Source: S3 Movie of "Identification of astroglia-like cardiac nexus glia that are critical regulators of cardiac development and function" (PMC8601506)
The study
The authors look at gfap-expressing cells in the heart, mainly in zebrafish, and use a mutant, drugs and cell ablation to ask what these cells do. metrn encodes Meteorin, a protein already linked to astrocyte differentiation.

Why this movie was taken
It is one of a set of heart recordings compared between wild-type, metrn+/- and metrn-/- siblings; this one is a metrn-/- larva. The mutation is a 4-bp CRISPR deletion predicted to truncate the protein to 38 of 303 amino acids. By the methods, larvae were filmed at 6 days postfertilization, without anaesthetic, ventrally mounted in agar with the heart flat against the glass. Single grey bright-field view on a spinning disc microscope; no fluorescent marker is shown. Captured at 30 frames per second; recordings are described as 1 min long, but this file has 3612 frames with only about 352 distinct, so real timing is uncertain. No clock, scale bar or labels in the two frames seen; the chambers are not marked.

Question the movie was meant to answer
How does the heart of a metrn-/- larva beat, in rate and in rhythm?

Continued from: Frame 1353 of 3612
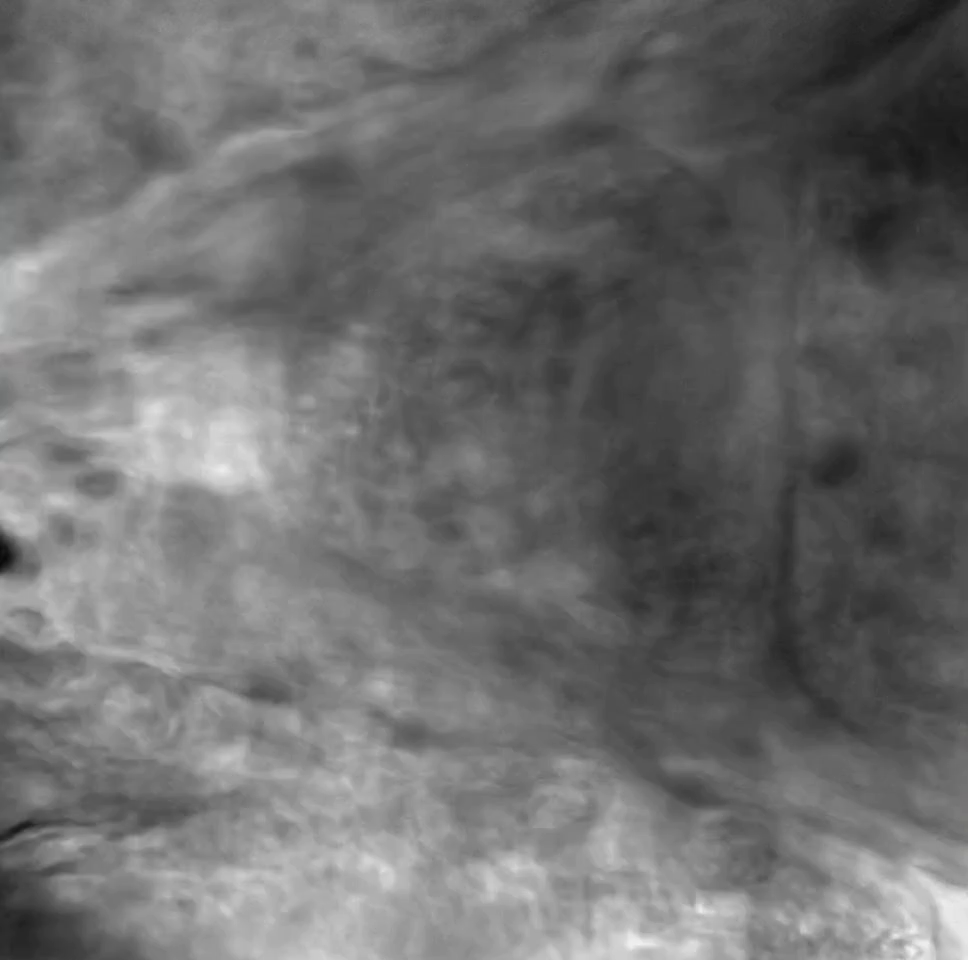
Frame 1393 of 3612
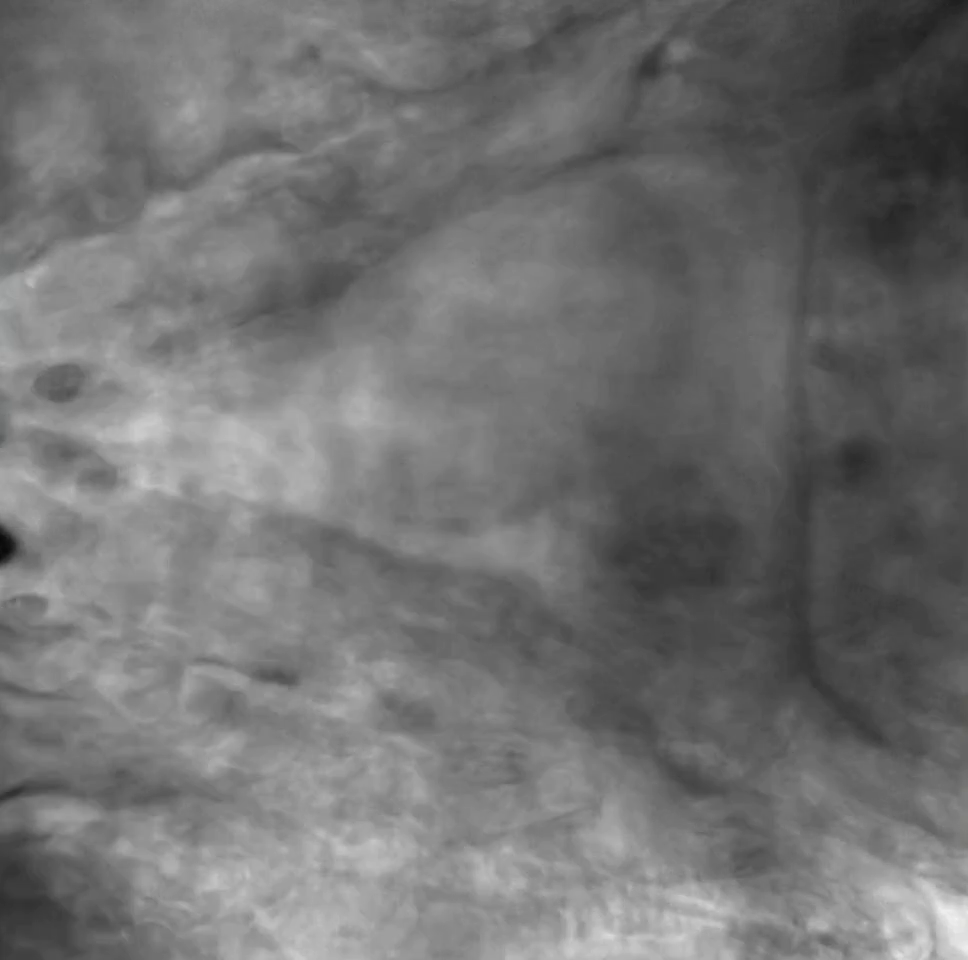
The probable ventricle ends a long diastole and ejects. The larva's movement settles while the chamber stays dark and coarsely grained for two more images. The lower atrium then pales while a dark core remains in the ventricle, as expected when the atrium contracts and tops it up. In the next image the ventricle is pale and smooth, the crescent beneath it is open, and the lower atrium is dark again, which fits ventricular ejection with atrial refilling. So one atrial contraction is followed by one ventricular contraction, with roughly one image between them.

This ejection comes about seven distinct images after the last one, about 1.2 seconds if the recording lasted one minute, against 2.2 images during the faster rhythm. The run of filled-looking images is therefore a prolonged diastole, not similar moments borrowed from different beats.

The grain vanishes with ejection while nearby cells are sharp, which argues against overlying skin, though a depth change could contribute. The bright gap at the tapering end also loses its border, perhaps as the elastic bulbus receives blood, but no bulbus wall is distinct.

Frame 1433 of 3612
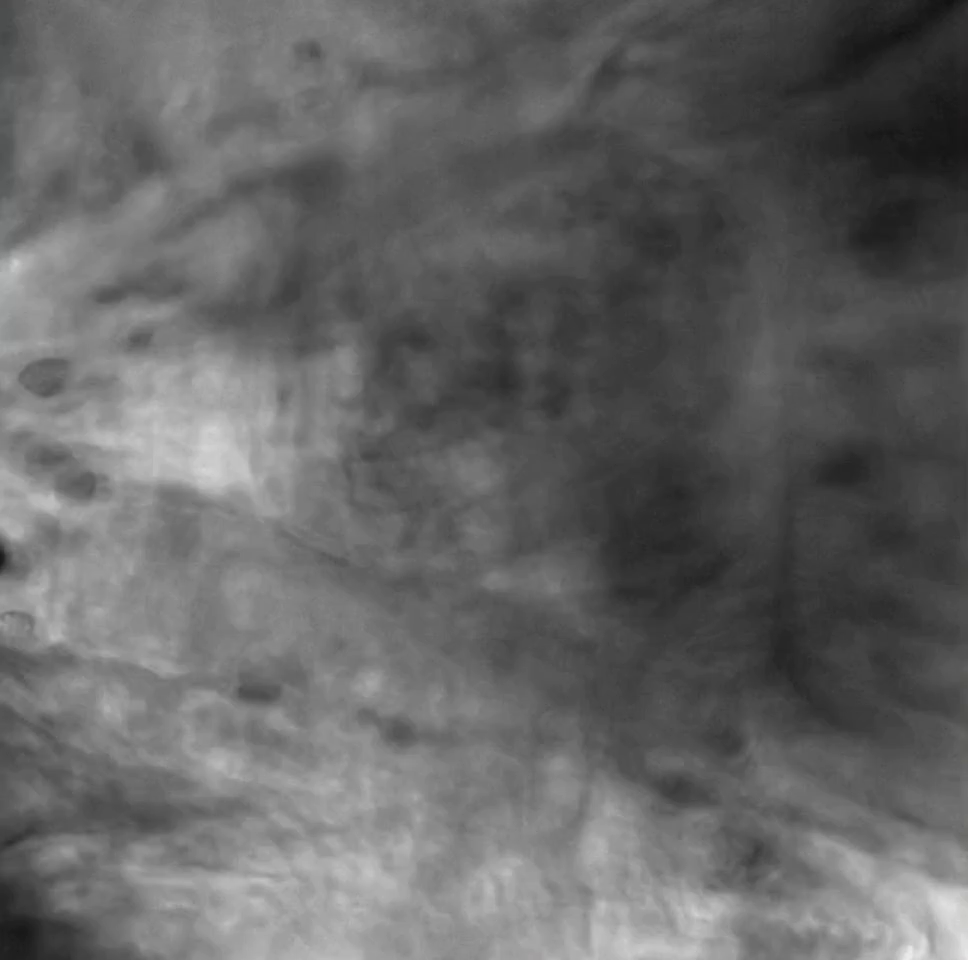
The probable ventricle goes through another long, slow filling and still looks filled when the larva next moves. It starts pale and smooth, then over four successive images darkens step by step while the surrounding tissue is nearly still, and the pale crescent beneath shrinks to a small wedge. Relaxing myocardium taking in blood from the atrium would do this. The lower atrium stays dark, so it has not yet contracted. The thin arc inside the sharp curved edge, with a pale gap outside it, therefore fits the outline of the full heart better than an atrial wall drawing inward.

The bright gap at the tapering end regains its border and fine streaks, perhaps folds of an elastic bulbus wall recoiling between ejections.

The grain sharpens across heart and neighbouring tissue alike while the chamber hardly changes, so part of it depends on depth; the rest may appear because the wall and blood are almost still. The sharp edge and nearby tissue then slide toward the tapering end, probably through skeletal muscle. The near-identical filled images are separate moments in one diastole: the pacemaker has again held off for several images, as it would if autonomic drive to it had changed, although the movie does not show the cause.

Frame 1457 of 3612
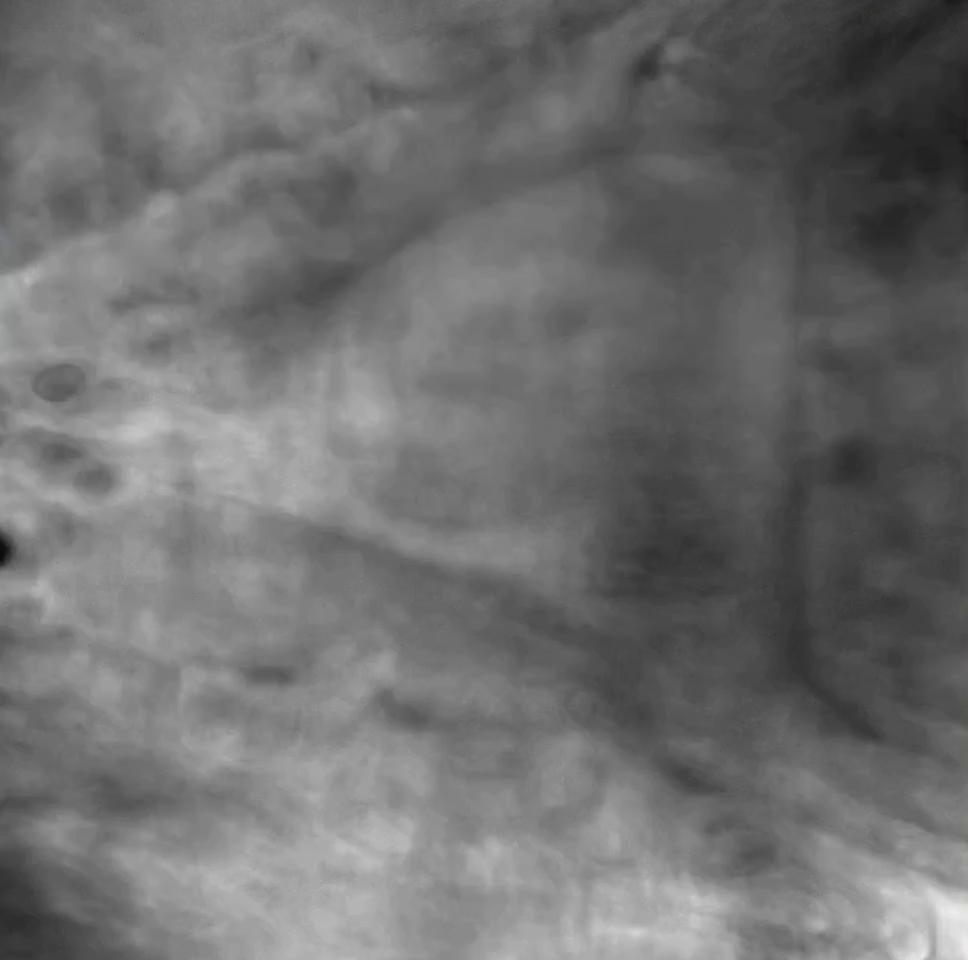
The heart ends its pause with atrial contraction followed by ventricular ejection, seen in three successive distinct images. At first both chambers are filled. The lower part of the probable atrium then pales while the probable ventricle keeps its broad dark core, as expected if the atrium has just pushed blood through the atrioventricular canal.

Now the ventricle is pale, its wall has drawn inward with a well-defined crescent beneath, and the lower atrium is dark again, so the ventricle has probably ejected while the atrium refilled. The neighbouring tissue is blurrier, so defocus may smooth the chamber's texture, but it would not open that crescent.

The sharp curved edge has slid back as the larva settled. With the heart this slow, the three images belong to one beat, and they show an atrial contraction leading a ventricular one, as normal atrioventricular conduction would produce. The ejection falls about six images after the last, close to one second if the recording lasted one minute. The slowing therefore probably arises in the pacemaker or its nervous control and spares conduction between the chambers.

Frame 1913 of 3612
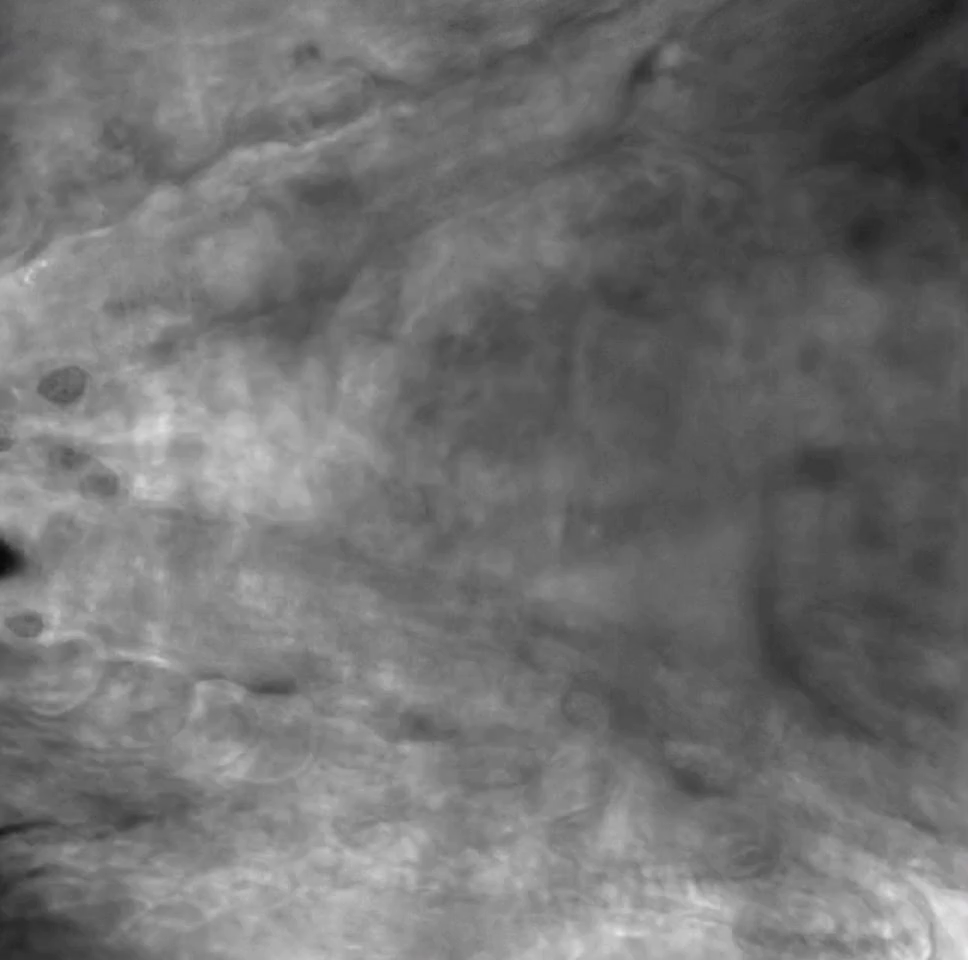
The heart returned to its faster, regular beat. Almost at once after the last slow beat, the two chambers again swapped state at nearly every distinct image, and they kept this up across more than 40 images at about 0.46 cycles per image. That is near 2.7 beats per second if the recording lasted one minute, with no gap long enough for a dropped beat. The slowing was therefore reversible, which fits a passing change in drive to the pacemaker better than damage to the myocardium.

When the probable ventricle has a dark, blood-filled core, the lower part of the probable atrium is pale, as now; when the ventricle pales and the crescent beneath it opens, that atrial region darkens. Shortly before the current frame it became a compact dark pool beside a small, smooth ventricle, the clearest sign yet of atrial filling during ventricular ejection. In-between states also appear, as expected if the chambers fill and empty progressively.

The ventricle has since refilled, its mottling perhaps blood cells or trabeculae, although sharper focus across neighbouring tissue adds to it. The sharp curved edge has drawn toward the heart's tapering end. Because similar shifts and sharpening often accompany filled ventricles, heartbeat-driven tugging may explain some movements I attributed to skeletal muscle.

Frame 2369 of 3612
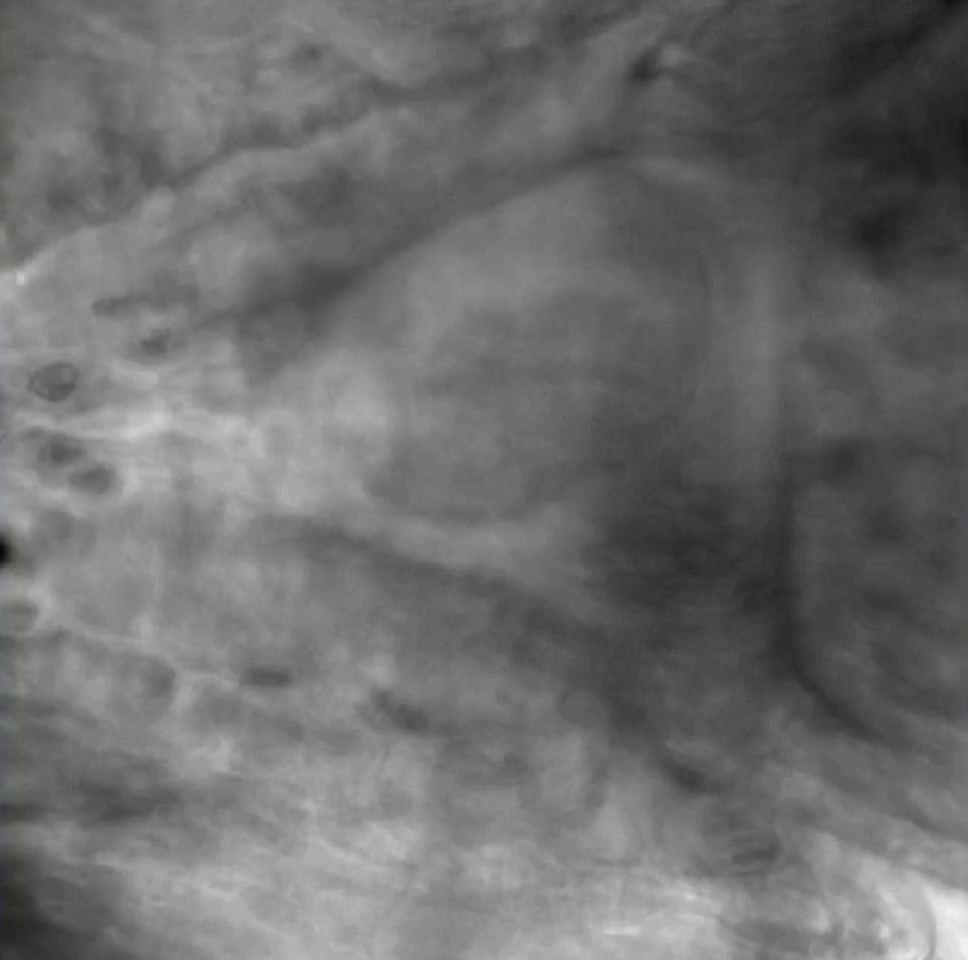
The ventricle has probably just ejected while the atrium refilled. It is now compact and smooth, with a pale crescent clearly open beneath it, and a dense, mottled pool fills the lower atrial region beside the sharp curved edge, probably packed erythrocytes returning through the sinus venosus. A pale strip has also opened inside that edge higher up, perhaps pericardial fluid occupying space the shrinking ventricle gave up.

Before this, the heart also showed a state with both chambers fairly dark, as expected late in relaxation before the atrium contracts, and then a filled ventricle beside a pale lower atrium.

The sharp edge lies nearer the tapering end when the lower atrium is pale, and moves back when it is dark. This strengthens heartbeat-driven tugging: an emptying atrium could draw in the pericardial wall, so some of the shifts I assigned to skeletal muscle were probably part of the beat.

The chambers kept alternating throughout, at about 0.44 cycles per distinct image. That is a few per cent slower than before, near 2.6 beats per second if the recording lasted one minute, and no beat was dropped.

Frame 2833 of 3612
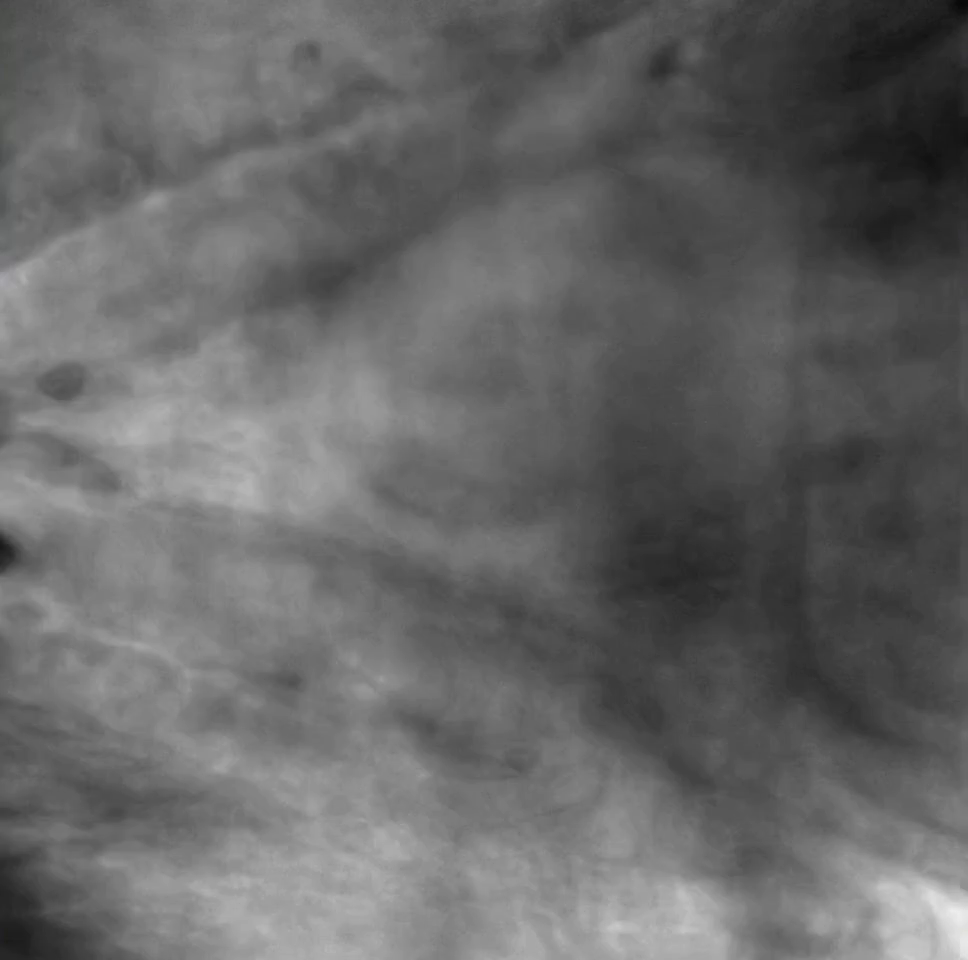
The heart is again caught with its ventricle probably emptied and its atrium filled, after passing through the opposite state many times. At first the ventricle stays compact while blood darkens the lower atrium. The ventricle then appears dark and mottled beside a pale lower atrium, as expected once atrial contraction has filled it. Later both chambers are fairly dark, which fits late relaxation. The ventricle next pales, its crescent reopens, and the atrial pool deepens to its present dense state, probably as erythrocytes return through the sinus venosus. At this rate each beat spans only about 2.2 images, so such an ordering is stitched from different beats.

The atrium is dark in both the previous and current frames, yet the sharp curved edge now lies farther from the heart's tapering end, and neighbouring cells have shifted and blurred. Beat phase therefore cannot explain all of that edge's movement; a body movement, probably muscular, with a depth change is likelier here.

Both chambers still pump regularly in this metrn-/- larva, at about 0.445 cycles per distinct image, close to 2.6 beats per second in a one-minute recording. Brief body movements during the interval did not interrupt that rhythm.

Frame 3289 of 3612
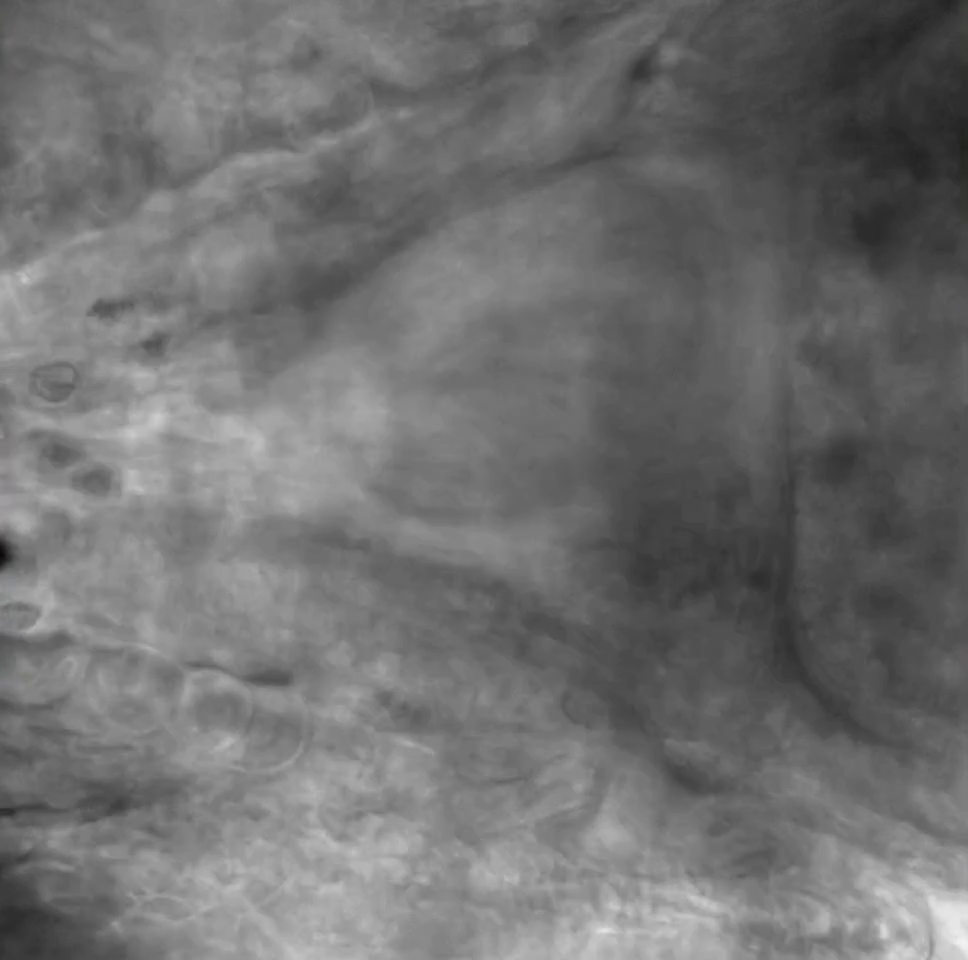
The heart kept passing blood between its chambers and is again caught with the ventricle probably near the end of ejection and the atrium refilled. Early on the ventricle stays compact above an open crescent; a dark core then fills it while the lower atrium pales, as expected after atrial contraction. A smoother, evenly grey ventricle beside a still pale atrium may be a moment early in ejection. Later both chambers are fairly dark, then the crescent reopens and the lower atrium darkens, probably with returning erythrocytes.

The ventricle is clearly mottled in one drawn-in state with a full atrium, so mottling is not specific to filling as I once suggested. Residual blood, trabeculae or sharper focus could produce it. The ventricle is now paler with faint streaks, perhaps muscle bundles, although large rounded cells beside the heart have also sharpened.

The beat stayed regular for the first half, near 0.445 cycles per distinct image or 2.6 per second in a one-minute recording. Later it loosened slightly: two intervals between ejections stretched to about four images, one around a body movement and one without a large movement, with the faster alternation returning after each. Both may be single lengthened beats, too few to call a sustained change.

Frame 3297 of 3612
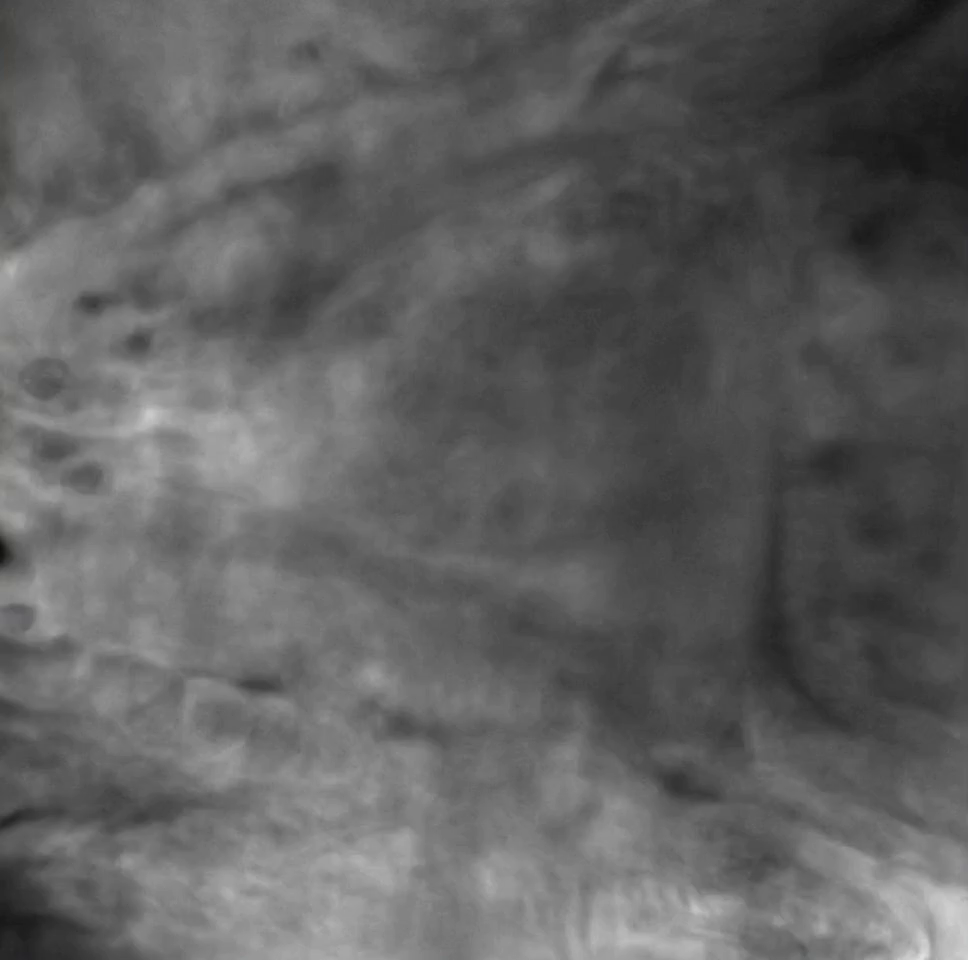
The ventricle has probably gone from late ejection to being refilled by the atrium. Its pale, faintly streaked interior is now broadly dark and mottled, and the crescent beneath it has shrunk to a faint wedge. Meanwhile the dense pool in the lower atrium has thinned to a similar grey, as expected if atrial contraction sent erythrocytes through the atrioventricular canal. A small rounded dark patch low in the ventricle could be a blood-filled pocket between trabeculae, though overlying tissue is possible.

The sharp curved edge has moved toward the heart as the lower atrium paled, again fitting a pull from the emptying atrium. Cells beyond the tapering end shifted slightly in the same direction, away from the heart, which that pull cannot explain; the swelling ventricle may push them, or the body moved. The large rounded cells have also blurred, so a depth change may exaggerate the mottling. This single transition gives no rate or rhythm.

